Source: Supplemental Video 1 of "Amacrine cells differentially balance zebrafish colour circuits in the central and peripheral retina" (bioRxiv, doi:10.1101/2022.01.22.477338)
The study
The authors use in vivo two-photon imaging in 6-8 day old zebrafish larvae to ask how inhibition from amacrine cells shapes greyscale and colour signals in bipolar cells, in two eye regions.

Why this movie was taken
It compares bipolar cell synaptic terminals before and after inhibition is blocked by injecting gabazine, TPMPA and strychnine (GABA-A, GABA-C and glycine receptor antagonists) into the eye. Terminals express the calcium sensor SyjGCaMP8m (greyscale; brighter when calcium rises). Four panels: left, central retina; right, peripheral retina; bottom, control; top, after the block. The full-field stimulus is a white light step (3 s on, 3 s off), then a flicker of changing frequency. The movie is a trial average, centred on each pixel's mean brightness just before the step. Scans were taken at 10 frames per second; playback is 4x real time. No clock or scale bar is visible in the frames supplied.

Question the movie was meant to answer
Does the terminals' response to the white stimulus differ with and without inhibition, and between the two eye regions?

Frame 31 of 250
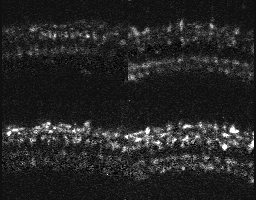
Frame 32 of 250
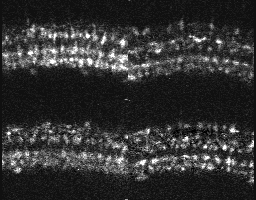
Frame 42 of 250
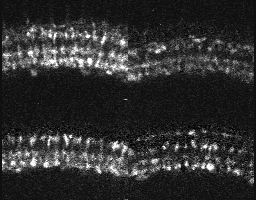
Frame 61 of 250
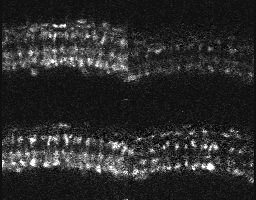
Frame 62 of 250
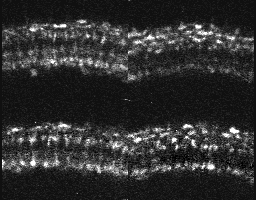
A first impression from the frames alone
Inhibition appears to hold terminal calcium level while the underlying excitation fades: adaptation cancellation. Frames: control central ON rows build for about half a second and then hold, and control OFF margins hold through each dark step. The same depths after block start high and sink within 1-3 s (peripheral ON to a third to 60%, OFF bands to about 30-50%). Established: blocking inhibition would simply be expected to raise calcium. Inference: excitatory drive may decay in both conditions, while amacrine inhibition starts strong and relaxes in parallel, so that control output is a near-constant difference. The slow build of control ON rows is the shape this predicts. Lost crossover support, channel inactivation or drug effects in the outer retina are alternatives.

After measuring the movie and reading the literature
Without amacrine inhibition, held light signals fade
When inhibition in the fish retina is blocked, bipolar cell terminals jump to full calcium signal and then fade during steady light or dark, whereas most normal terminals hold their level; the source paper already shows this, and the proposed cause (inhibition fading in step with excitation) is untested.

The movie cannot test the proposed mechanism: excitation, voltage and inhibition were never recorded together. What it shows is the effect of the drugs on terminal calcium.

Most bipolar terminals in the normal larval retina hold a nearly constant calcium level through a 3 s light or dark step. After inhibition is blocked they jump to full strength and fade. Scoring small tissue blocks in the example fields, the signal ended below 80% of its peak in 86 of 86 blocks after the drugs and in 15 of 113 control blocks. The exceptions are mainly peripheral ON, where 10 of 31 control blocks also fade, so 'control holds' should be narrowed there. Sorting pixels from the other movie gives the same ON result; OFF was barely testable that way. Pooled ratios are 0.96-0.97 in control and 0.24-0.70 after block, and saturated pixels do not explain this. The display zero is unknown, so exact fractions are soft. The colour-step movie repeats it: 19 of 21 group responses fade after block, and 12 of 13 hold in control.

None of this is new. The authors state that responses become larger and more transient in all terminals, plot both waveforms in Figure 5, and show it in paired terminals with a sham control.

The first reader's idea is that excitation fades in both conditions and inhibition fades with it, leaving a constant difference. Many amacrine traces do fade. But cone output under the drugs shows no matching collapse; fade varies with step and colour; and blocked peripheral ON means sink below control late in the half step, though a baseline shift could cause that. Blocked ON terminals also switch off slowly after the 3 s step (25/26 central and 22/22 peripheral blocks, against 5/37 and 10/29 in control). Parallel decay does not predict this. Neither does lost inhibitory pull alone, because the same central ON blocks switch off quickly after long light (0/25 slow), which points to history or calcium load. In the periphery, unmasked On-Off responses confuse this measure, and central OFF could mostly not be scored.

The nearest paper I opened shows, in the same animal and compartment, GABAergic crossover inhibition making OFF terminals sustained. I favour that plus intrinsic fading, at about 40%, with intrinsic fading alone close behind. That inhibition is needed for the held level is well supported; matched cancellation is a possible, untested reading.

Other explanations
(1) Parallel decay of excitation and same-sign inhibition (first reader), about 20%. For: many amacrine clusters are transient (Figure S2), more so peripherally (72.6% against 49.8%), where ON fade is also stronger. Against: some central clusters (e.g. C7, C25, C27) look sustained; block fade varies by step and colour (pooled 0.29-0.70; 0.14-0.76), so a match would have to hold for each; slow switch-off is not predicted; blocked ON means drop below control late in the half step and flicker, clearly in the periphery (Figure 5B), which subtraction from unchanged drive cannot give unless baseline or z-score units shift, which is possible; central OFF does not follow the regional rule (0.24, more fade than peripheral 0.41). (2) Intrinsic fading only (calcium channel inactivation, K(Ca), buffering, sensor ceiling), about 30%. For: flat-topped peaks, load-dependent central ON clearance. Against: the weaker half step fades more than the full step, although it always follows the full step, so order may explain this. (3) Cone or horizontal-cell drug effect, about 5%: cone traces to 2 s steps keep non-fading shapes with drug (Figure S4), with a slow sensor and no 3 s white step. (4) Injection, focus, scaling artefact, below 5%: sham, saturation.

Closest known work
Nearest opened: PMC4848346 (Rosa 2016). Same: zebrafish bipolar terminals in vivo, inhibition makes a sustained output from a band-pass drive; gabazine cuts the low-pass OFF group by 73%; vehicle has no effect. Differs: flicker tuning, single drugs, crossover. What is left as new beyond it: step fade in ON terminals and full block, and that is already in the source and its journal version PMC7619013 (opened). Only the matched parallel decay is left, and it is untested. Nikolaev 2013 (source reference 25): from memory, depression of inhibition offsets bipolar depression in contrast adaptation; not opened, a lead only. PMC4459976 (opening of abstract only): bipolar release splits transient and sustained channels.

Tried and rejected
Clipping, drift, duplicates, bleaching. Circular pixel sorting: repeated with polarity from movie 2; ON holds, OFF is barely testable in block. Exponential fits were unreliable in 3 s windows, replaced by end/peak and half-times. Absolute brightness between panels not compared: scaling unknown. Control peripheral ON fades in 10/31 (full) and 12/31 (half) blocks, so the first reader's 'hold' is narrowed. The load effect on clearance is clear only in central ON (0/25 against 25/26 slow); peripheral ON is slow either way (14/15, 22/22). Nine literature searches; none found a direct match for parallel decay. The last one, for adaptation of inhibition, returned mostly unrelated papers, so absence in print is not established.

